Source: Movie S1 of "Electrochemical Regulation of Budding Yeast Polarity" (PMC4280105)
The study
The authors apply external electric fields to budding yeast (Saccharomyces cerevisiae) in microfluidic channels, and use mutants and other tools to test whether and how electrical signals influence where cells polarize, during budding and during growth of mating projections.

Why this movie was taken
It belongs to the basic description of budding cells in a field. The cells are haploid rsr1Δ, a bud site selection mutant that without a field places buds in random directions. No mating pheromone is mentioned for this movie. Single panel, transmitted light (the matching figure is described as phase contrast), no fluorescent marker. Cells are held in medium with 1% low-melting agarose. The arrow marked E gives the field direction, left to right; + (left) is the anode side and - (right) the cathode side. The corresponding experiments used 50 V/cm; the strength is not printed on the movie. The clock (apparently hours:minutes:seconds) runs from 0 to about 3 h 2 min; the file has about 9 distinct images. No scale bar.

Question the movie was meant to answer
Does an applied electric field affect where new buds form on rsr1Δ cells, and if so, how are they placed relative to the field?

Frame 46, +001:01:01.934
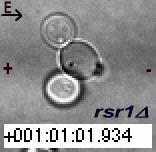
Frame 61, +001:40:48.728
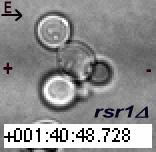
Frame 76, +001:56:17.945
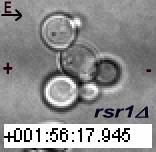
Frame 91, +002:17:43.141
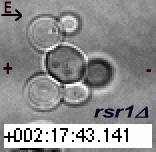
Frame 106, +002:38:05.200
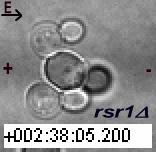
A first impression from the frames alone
Every bud that starts during recording lies on the cathode-facing side, and none on the anode-facing side. Seen: the mother, third cell and daughter each put a new bud on the cathode-facing half, within about 30 degrees of the field axis. They did so at different times (by about 1 h 1 min, 1 h 41 min and 1 h 56 min), and a fourth bud by 3 h 2 min is probably similar. The daughter and third cell both had free anode-facing wall. Known: rsr1Δ haploids without a field bud at unpredictable sites. Inference: the field orients Cdc42 polarization without the Rsr1 landmark pathway. The staggered timing argues against one transient shared disturbance, but the cells touch and the sample is very small.

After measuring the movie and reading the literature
Yeast buds emerge facing the negative electrode
In one cluster in an electric field, three of three yeast cells lacking their normal bud-placing system put a new bud on the side facing the negative electrode, which is what the source paper already reports for many cells.

Budding yeast normally choose a bud site through a landmark system acting through Rsr1. Without it they still make one bud, but at an unpredictable place. The movie asks whether an electric field can supply direction.

First, what this movie cannot show. It has no field-free or reversed-field comparison and no polarity marker, and none of the other five movies contains budding in a field. It is one cluster of three touching cells in nine distinct images.

Within those limits the observation is correct: three of three buds with a clear parent face the cathode. The middle cell's bud is seen by 1 h 1 min at 27 to 35 degrees from the cathode direction, the lower cell's by 1 h 41 min within 5 degrees, and the upper cell's by 1 h 56 min at 25 to 28 degrees, with placement error of 6 to 8 degrees. A fourth bud at 3 h 2 min would be cathodal if it belongs to the middle cell, but slightly anodal if it belongs to the first bud. Timing favours the middle cell; the count is thus three of three, or at worst three of four.

Rotation did not carry the buds there: they are cathodal when first seen, and cluster axes changed by at most 17 degrees. Contact helps the cathode half for the middle cell only and hinders it for the other two. Even so, three of three in one half arises by chance about one time in eight, so the clip is an illustration, not a proof.

The source paper makes this very claim and cites this movie. It plots angles with and without field for more than 50 cells, dependence on strength and duration, the same bias in two strain backgrounds, and polarity caps turning to the cathode. The reader's inference, that the field orients Cdc42 polarity without Rsr1, is therefore supported by the paper, not by this movie. What senses the field upstream is unknown to the authors; orientation is weakened, not abolished, in bem1-s1 and calcineurin mutants.

Wild-type mating projections in S2, S3 and S6 go to the anode. In S5 my measurement found both cell ends growing in four of four cells, without a clear anodal bias.

The nearest independent work I opened shows Candida albicans germ tubes emerging on the cathode-facing pole.

Verdict: real, correctly interpreted, and the published result for this movie. Nothing new remains beyond one uncertain case of a cell budding cathodally twice.

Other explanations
1) Chance in this clip: 3/3 in one half has p about 0.12 even after excluding contacts, so the clip cannot reject it at that coarse level; the paper's n>50 populations do. About 0.03. 2) Contact or crowding: tested by excluding wall within 30-50 deg of a neighbour. It favours the cathode half for the middle cell (0.75-0.92) but disfavours it for the upper and lower cells (0.36-0.40), so it may have helped one cell of three. About 0.01 as the full account. 3) Buds carried there by rotation or drift: cluster axes within 17 deg and buds already cathodal when first seen, agarose-held cells. About 0.005; emergence between the sparse images was not seen. 4) Electrode products or a chemical gradient: agarose blocks shield the channel and Hog1 does not respond, in a test with pheromone; not tested in this movie. About 0.005. Separate question: bud 4 belongs to bud 1 rather than the middle cell, about 0.15. Its 97-133 min delay after bud 1 fits the paper's second-bud time of about 125 min at 50 V/cm.

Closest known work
PMC4280105 (source paper, passages opened): the identical observation, strain and movie, with controls and numbers; nothing is left as new. PMC1885950 (passages opened): Candida albicans germ tubes emerge almost only on the cathode-facing pole, reduced by low calcium or loss of Cch1 or calcineurin; same direction of emergence, different species and structure, 10 V/cm. PMC5536948 (not opened, abstract): optogenetic recruitment of Cdc24 or Bem1 can induce polarization at a site; no electric field.

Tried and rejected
Cluster rotation as cause: axes within 17 deg. Contact-restricted wall as cause: fails for 2 of 3 cells. Bud 4 as an anodal exception on bud 1: left open, disfavoured. Field-free or reversed-field budding in the other movies: none. My first draft said all wild-type field movies show anodal growth; for S5 the end-displacement measurement does not clearly show it, so that is withdrawn. Circle fits on out-of-focus cells have weak edges, so hand-set centres are given beside them.

